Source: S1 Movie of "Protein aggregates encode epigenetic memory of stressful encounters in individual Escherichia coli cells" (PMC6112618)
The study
The authors use fluorescent reporters and single-cell time-lapse microscopy to ask when protein aggregates form in Escherichia coli, what happens to them afterwards, and whether they matter for the cells that carry them.

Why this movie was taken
It is part of the basic description of cells after a sublethal heat shock. An exponential-phase E. coli MG1655 ibpA-msfgfp cell was heated at 47 °C for 15 min in liquid, then mounted on an agarose pad and filmed at 37 °C. IbpA is a small heat shock protein that binds misfolded and aggregated proteins; it is fused to monomeric superfolder GFP at its native chromosomal locus, so GFP reports IbpA amount and location, and compact bright spots are read as protein aggregates. Left: phase contrast. Right: GFP fluorescence (white on black) with computed cell outlines in green. The clock at top right gives time after heat shock, apparently hours:minutes, from 00:10 to 02:14, with frames about 4 min apart. Scale bar 2 µm.

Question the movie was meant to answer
After a sublethal heat shock, what happens over time to the IbpA-msfGFP signal, and to the cell and any descendants?

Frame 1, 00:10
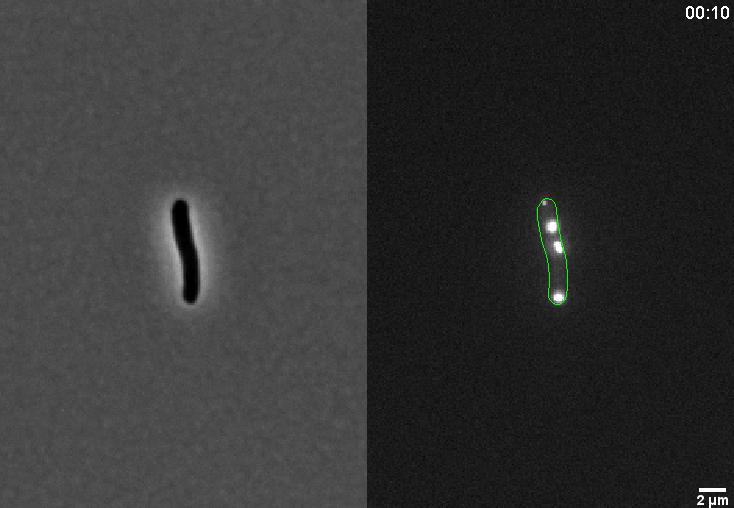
The system is a single E. coli cell managing proteins that 15 minutes at 47 °C has unfolded. In E. coli generally, heat stabilises the transcription factor σ32, which raises production of chaperones and proteases. Among these, the small heat shock proteins IbpA and IbpB need no ATP; they coat misfolded proteins and keep them in a form that DnaK and ClpB can later pull apart and refold. Aggregates too large to pass through the DNA-packed nucleoid tend to collect at the poles and in gaps between nucleoids. The movie asks whether this cell resumes growth, and whether its aggregates are dissolved, diluted or handed unequally to descendants.

Ten minutes after the shock, the cell has already gathered most of its visible IbpA-msfGFP into compact aggregates, leaving only a faint cytoplasmic signal. One bright focus fills a pole, two more lie near midcell and about a quarter of the length from the other pole, and that pole holds a much dimmer spot. The interior foci probably sit between or beside nucleoids, though DNA is not labelled. The cell is intact and phase-dark, so it has not lysed; at nearly 8 µm it is long, with no clear constriction. One frame cannot show whether it is growing.

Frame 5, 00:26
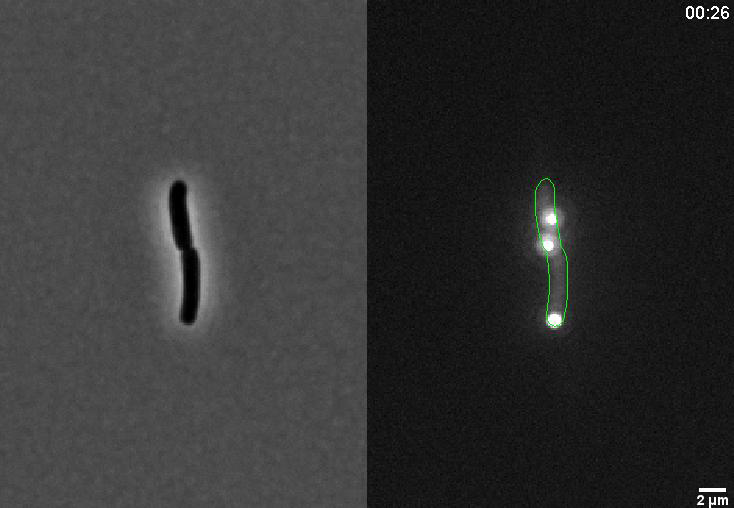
The cell has resumed growth and begun dividing without first clearing its large aggregates. It lengthens from about 8 to 10.6 µm in 16 minutes, a rate equivalent to doubling in roughly 35 minutes, so wall synthesis and metabolism are working well. A notch now marks midcell, where the division machinery is probably building a septum; separation is not yet evident.

The three large IbpA-marked aggregates persist and load more IbpA-msfGFP. The one that stays at its pole enlarges its bright area by about half, and the cytoplasmic signal more than doubles. Because aggregates and cytoplasm brighten together, simple release from the aggregates cannot be the source; new synthesis or GFP maturation after the shock is more likely. The interior pair shift without merging, probably as nucleoids and crowded cytoplasm limit their movement. The midcell aggregate now lies just to one side of the notch, so that half holds two large aggregates and the other half one.

The small spot at the opposite pole fades in place by 00:22. Bleaching is unlikely while everything else brightens, so this is perhaps disaggregation, although the spot could have left the focal plane.

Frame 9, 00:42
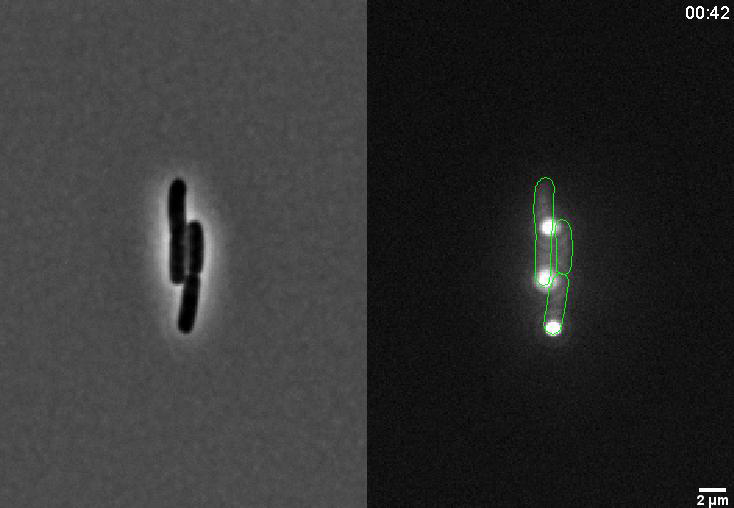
The recovering lineage is now dividing quickly, and its aggregates are passed on intact and unequally. By 00:30 the mother has split into two sisters, one with two aggregates and one with a single polar aggregate. The sisters keep elongating and slide past each other. By 00:42 the one-aggregate sister has divided again: the daughter keeping the older pole takes the whole aggregate, while the one made from the inner half has only diffuse IbpA-msfGFP. A second division within about 12 minutes suggests the long starting cell had postponed septation during heat stress and is catching up.

The other sister, about 8 µm long, is still outlined as one cell. Its aggregates have moved from about 2 to 4 µm apart: one stays at the new pole and the other lies near midcell, probably held apart by an expanding nucleoid. Total length again rises at a rate equivalent to doubling in about half an hour, so carrying aggregates does not visibly stop growth.

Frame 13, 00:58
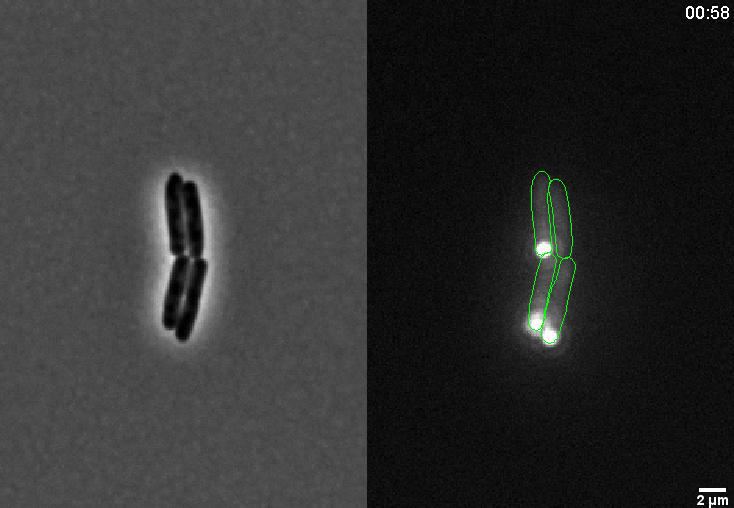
The lineage has sorted the mother's three large aggregates into separate cells: by 00:46 the two-aggregate sister divides, and each daughter takes one. The septum forms beside the former midcell aggregate, so this passes whole to the old-pole daughter, near its new pole. Three of four granddaughters now carry one aggregate each; the fourth has only diffuse IbpA-msfGFP.

That near-pole aggregate stays about 1 µm from the new pole, then moves into the pole between 00:54 and 00:58, probably into DNA-poor space as the nucleoid excludes it. Its blurring at 00:50–00:54 probably reflects motion out of focus rather than disaggregation, because it returns compact and bright. The other two hold their poles, where they should stay with the old-pole daughter at the next division.

Combined cell length rises from about 16.5 to 24 µm. The aggregate-free cell and its aggregate-bearing sister elongate by similar proportions, so inheritance carries no obvious growth cost over this short interval.

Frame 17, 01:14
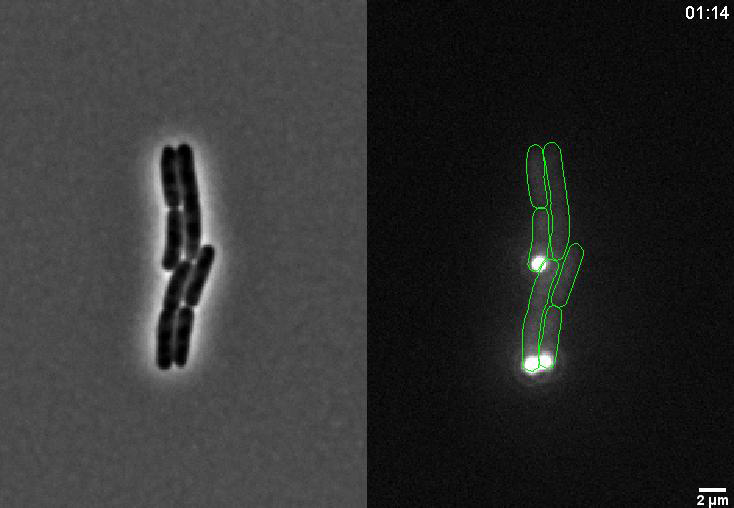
The lineage is diluting aggregates among more cells while keeping each one whole. Two aggregate-bearing cells divide, by 01:06 and 01:10, and in each the daughter that keeps the occupied pole takes the entire focus. Its sister starts with only diffuse IbpA-msfGFP, so three of six cells are now free of visible aggregates.

The second division shows that position, more than pole age, decides inheritance. Its aggregate sat at the pole made at the 00:46 division, so the daughter keeping the mother cell's original pole is born clean. Polar aggregates are probably held in place by nucleoid exclusion and their slow diffusion. The bright foci look saturated, so slow dissolution could go unnoticed.

Total length rises from about 24 to 37 µm, and all four branches elongate by nearly half. The aggregate-free cell from 00:42 is still undivided although its aggregate-bearing sister has split, so here carrying an aggregate neither slows growth nor visibly delays division.

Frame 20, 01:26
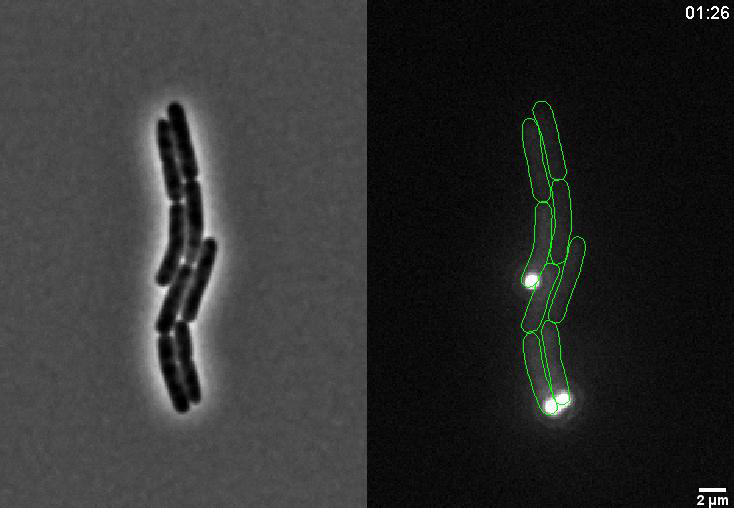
The lineage finishes another round of division while its aggregate load stays at three foci, so aggregate-bearing cells become a minority. By 01:18 both remaining long cells have split. The aggregate-free one yields two clean daughters, and in the other the daughter keeping the occupied pole inherits the whole focus. No clean cell develops a new bright focus, suggesting that new aggregation is minimal at 37 °C and that visible aggregates are mainly inherited from the heat shock.

Five of eight cells now hold only diffuse IbpA-msfGFP, and its level follows ancestry. Away from the foci, the carriers' cytoplasm is about twice as bright as that of the branch that lost its aggregate at 00:42, whose signal has roughly halved since 00:58. That fall is what growth alone would give if little new IbpA were made. Carriers may be topped up by IbpA leaving their aggregates, or may still make more of it.

All eight cells then elongate without dividing. Total length rises from about 37 to 50 µm, and the clean and aggregate-bearing branches each lengthen by about a third or slightly more. Since one cell of each kind divided late, division timing here does not track aggregate status either.

The two neighbouring foci stay separate in cells pressed side by side. All three remain polar and compact, although saturation would hide a modest loss.

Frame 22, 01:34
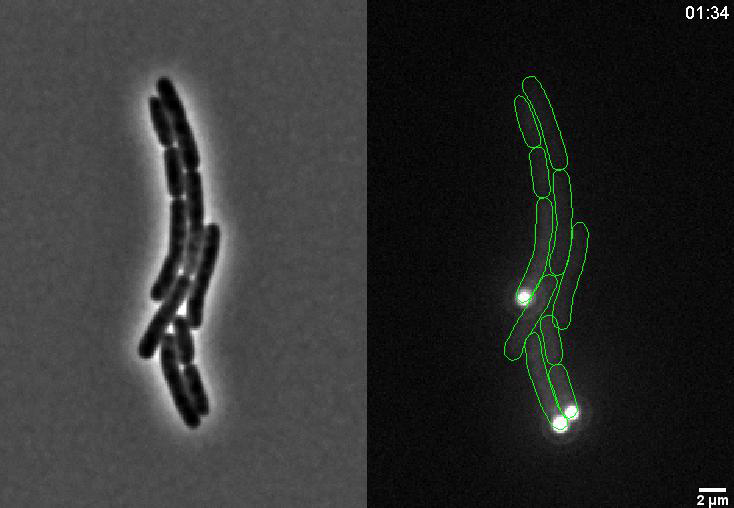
The lineage starts another round of division without fragmenting its aggregates, so three of ten cells now carry one, against three of eight before. By 01:30 one of the two neighbouring aggregate-bearing cells divides; the daughter with the occupied pole keeps the whole focus, and its sister holds only diffuse IbpA-msfGFP. By 01:34 a clean cell divides into two clean daughters. The six other cells elongate undivided, so the once near-synchronous divisions are drifting apart, probably through small differences in birth time and length.

Total length rises from about 50 to 63 µm in 8 minutes, still doubling in roughly 25 to 30 minutes. Clean and aggregate-bearing branches each lengthen by about 20–30%, with no consistent difference between them. As they lengthen, the cells push past one another, and one clean cell's pole swings free of its end-to-end neighbour.

All three foci remain polar, and no clean cell forms one, again pointing to inheritance rather than new aggregation.

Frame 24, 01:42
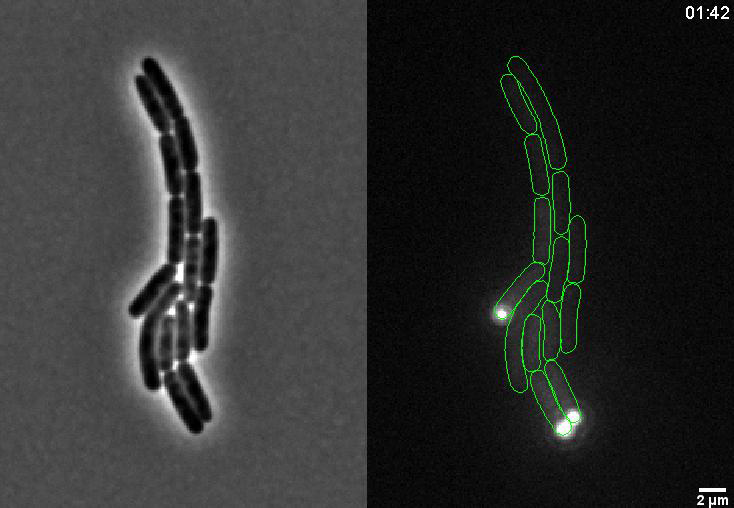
The lineage nearly completes its fourth round of division, and each aggregate again passes whole to one daughter. By 01:38 one aggregate-bearing and one clean cell split; by 01:42 another of each kind follows. In both aggregate-bearing cells, the daughter with the occupied pole keeps the focus and its sister has only diffuse IbpA-msfGFP. Ten cells become fourteen, still with three aggregates. The two long cells not yet outlined as divided are both clean, so the aggregates still show no sign of delaying division.

Total length rises from about 63 to 78 µm, a doubling time near 26 minutes. Confined elongation probably compresses the end-to-end rows: one long clean cell bends against its neighbours, and one new sister pair kinks at its junction.

The focus in that kinked pair looks smaller and dimmer from 01:38. Partial disaggregation is possible, but movement out of focus is as likely, since the other two remain bright.

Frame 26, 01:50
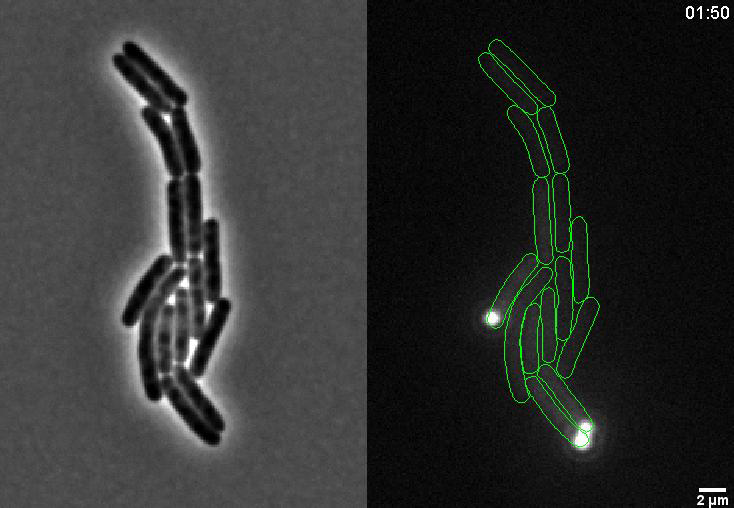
The lineage is mainly elongating between division rounds, so its three aggregates stay put. One long clean cell completes division by 01:46, giving fifteen cells, three with a polar focus. The other long clean cell, now about 11 µm, is still outlined as one; a faint waist near its middle suggests its septum is well advanced. The last cells to divide in this round are thus both clean, so late division here is not an effect of aggregates.

The focus that looked weaker at 01:38–01:42 is large and bright again at 01:46 and 01:50, which favours a temporary loss of focus over disaggregation. Clean cells still form no bright foci.

Total length rises from about 78 to 97 µm, and the three aggregate-bearing cells lengthen at least as much as most clean ones. This growth pushes cells apart at their junctions: one clean cell pivots away from its end-to-end neighbour, and the rows bend more sharply, probably because elongation builds up compression.

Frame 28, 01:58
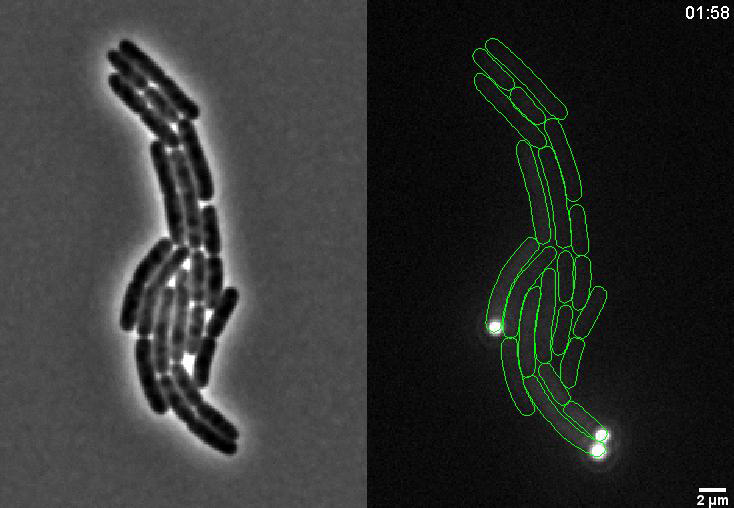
The lineage enters its fifth round of division while the same three aggregates persist, diluted by the growing number of cells. The bent clean cell with the faint waist has split by 01:54, finishing the fourth round. By 01:58 five more cells divide, four clean and one aggregate-bearing, so three of 21 cells now carry a focus. In the dividing carrier, one of the two neighbours, the daughter with the occupied pole again takes the whole aggregate. Roughly a third of each class has divided in this new round, so aggregates still give no sign of slowing the cycle, though three carriers are few.

The two neighbouring foci stay separate inside their own cells, and all three remain compact and polar. No clean cell forms a bright focus.

Total length rises from about 97 to 120 µm, still doubling in roughly 26 minutes. As cells push end to end, one clean cell slips sideways off its neighbour and slides alongside it, probably relieving compression in the row.

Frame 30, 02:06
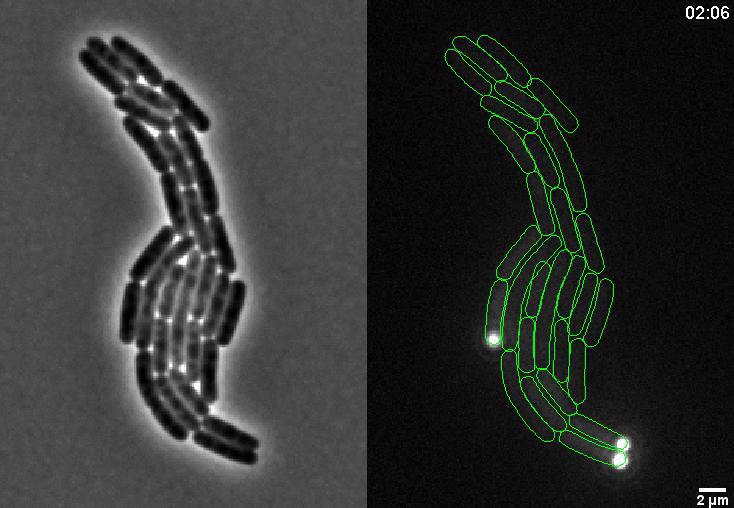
The lineage has nearly finished its fifth round of division, and its three aggregates now sit in three of 28 cells. By 02:02 the two remaining undivided carriers split; in each, the daughter with the occupied pole takes the whole IbpA-msfGFP focus and its sister keeps only faint diffuse signal. Three clean cells divide by then and two more by 02:06. All three carriers have therefore completed this round, while four of thirteen clean cells have not. The sample is small, but it again argues against an aggregate-linked delay.

The foci remain compact and polar, and the neighbouring pair, now in side-by-side cells of similar length, stay separated by their envelopes. The isolated focus is starting to dim, however: its bright area is about a sixth smaller than at 01:58, without the soft halo that marked its earlier loss of focus. IbpA may be leaving it as substrate is slowly removed, but bleaching could produce the same decline. No clean cell forms a bright focus, so growth and unequal inheritance still explain why most cells are clean.

Total length rises from about 120 to 150 µm, close to the earlier rate. In the crowded middle, a splayed clean cell rotates into line with its neighbours, probably pushed by their elongation.

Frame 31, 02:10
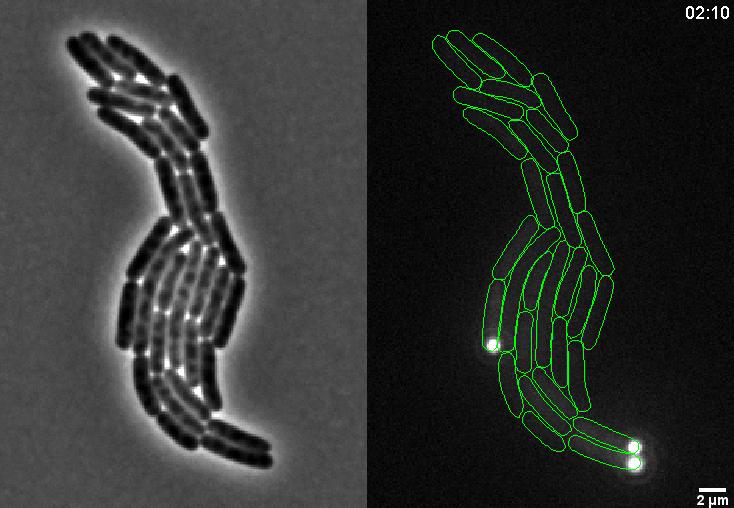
The lineage is closing its fifth round of division, with its three aggregates now in three of 30 cells. Two long clean cells split by 02:10, one in the upper strand and one on the lower curved edge, and all four daughters show only faint, diffuse IbpA-msfGFP. The two cells still undivided, each roughly 10 µm long in the crowded middle, are also clean. The stragglers therefore carry no visible aggregate, which again suggests that ordinary cell-to-cell variation sets their timing.

The three foci stay compact and polar. The two neighbouring carriers each lengthen by about a tenth in 4 minutes, close to the colony's pace, and no clean cell forms a focus.

In the upper strand, continued elongation probably drives buckling: two stacked clean cells turn more crosswise and one slides outward, while the cell on the opposite edge swings more in line with the strand. The newly divided pair also kinks at its fresh junction, where separated sisters can pivot.

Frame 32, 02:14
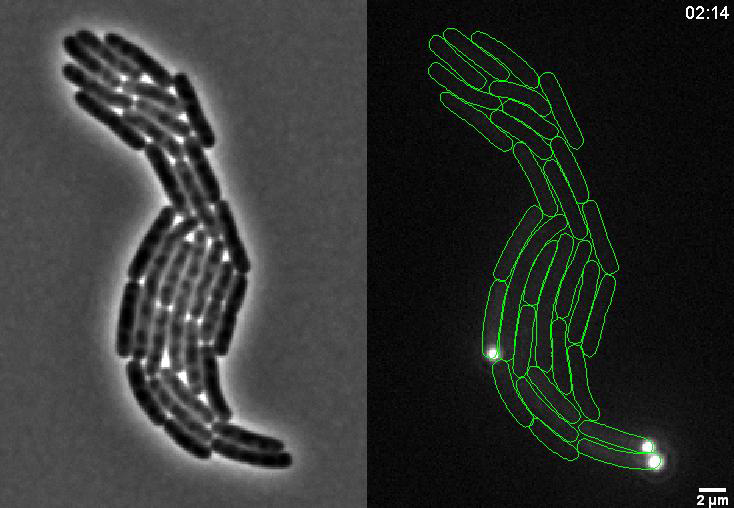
The lineage is elongating between division rounds, so it ends at 30 outlined cells with three aggregates. The three carriers each lengthen by about a tenth in 4 minutes, in step with the colony, and their foci stay compact and polar. The isolated focus keeps dimming, its bright area now about a third smaller than at 01:46–01:58, while the neighbouring pair fades less. This could be slow loss of IbpA or substrate, or bleaching. No clean cell forms a focus, and the two long clean cells in the crowded middle are still outlined as undivided. The carriers' cytoplasm remains clearly brighter than that of the long-clean branches, where diffuse IbpA-msfGFP is almost gone.

In the upper strand, the kinked sister pair swings further crosswise while the stacked cells beside it slide outward and line up with the tip. The strand thus becomes wider and shorter even as its cells grow, probably because side-by-side packing relieves compression. At the opposite end, elongation pushes the two neighbouring carriers outward, with one edging ahead.

Over about two hours, the large heat-shock aggregates outlasted roughly five rounds of division, each passing whole to one daughter at every division. Unequal inheritance, rather than clearance, left 27 cells clean, although the surviving foci may be slowly shrinking; this single lineage shows no evident growth cost.

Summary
After heat shock, E. coli must recover growth while coping with misfolded protein. IbpA binds such protein, and DnaK and ClpB are known from other work to extract and refold it once the small heat shock proteins dissociate (PMC6834283). At 00:10 this cell already holds three large IbpA-msfGFP foci and one small one. It regrows without first clearing the large foci, which take on more IbpA, while the small one fades by 00:22.

The first division, by 00:30, splits the large aggregates two to one; by 00:46 three of four cells carry one each. By 00:58 all three are polar, probably kept there by nucleoid exclusion and slow diffusion, as reported for other IbpA-marked aggregates (PMC3636022). At each later division (rounds near 01:06–01:18, 01:30–01:46 and 01:54–02:10), the daughter with the occupied pole takes the whole focus and its sister is born clean. Cell length doubles about every 27 minutes. By 02:14, 30 outlined cells include three carriers, and elongation has bent the crowded rows into a curved microcolony.

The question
The IbpA-msfGFP signal first rises, in foci and cytoplasm alike. The cytoplasmic part then fades as cells multiply, while the compact part stays in three large foci that pass whole to single daughters, so descendants become mostly aggregate-free (27 of 30 by 02:14). The starting cell survives and its lineage grows fast, with carriers and clean cells keeping similar pace. The frames at 00:10, 00:58, 01:34, 01:58 and 02:14 show this.

The movie answers clearly on persistence and asymmetric inheritance, but only partly on the rest. The foci dim modestly late on, and saturation and possible bleaching prevent reading this as dissolution; GFP also reports IbpA rather than the aggregated substrate. One lineage with three carriers and no unheated control cannot exclude a small growth cost, such as the slower elongation reported elsewhere for old-pole daughters with more aggregates (PMC11578582), or show a later benefit.

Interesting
1. One aggregate beside a fresh septum moves into the new pole by 00:58, so the daughter keeping the mother's original pole is later born clean. Aggregates may therefore mark old poles only after capture. The event is clear, but nucleoid exclusion is a guess here. Test: label DNA and track many foci with and without nucleoid perturbation.

2. Diffuse IbpA-msfGFP more than doubles by 00:26, then halves about every 28 minutes in the oldest clean branch, close to the growth rate, while carriers stay brighter in their cytoplasm to the end. IbpA synthesis may stop early and growth dilute what remains, with aggregates acting as a reservoir or keeping production up in carriers. The difference is clear, and the companion heat-shock movie S2 shows it too; the mechanism is uncertain, and glare and bleaching affect the size. Test: unsaturated z-stacks, photobleaching of the focus or cytoplasm, and an ibpA transcription reporter.

3. The roughly 8 µm starting cell divides at nearly 11 µm, and its 5.5–6 µm daughters divide again within 12–16 minutes, against 24–36 minutes in the next round. Septation may have lagged growth during stress. Confidence is moderate, as its earlier history is unseen. Test: film FtsZ through heating, alongside unheated controls.

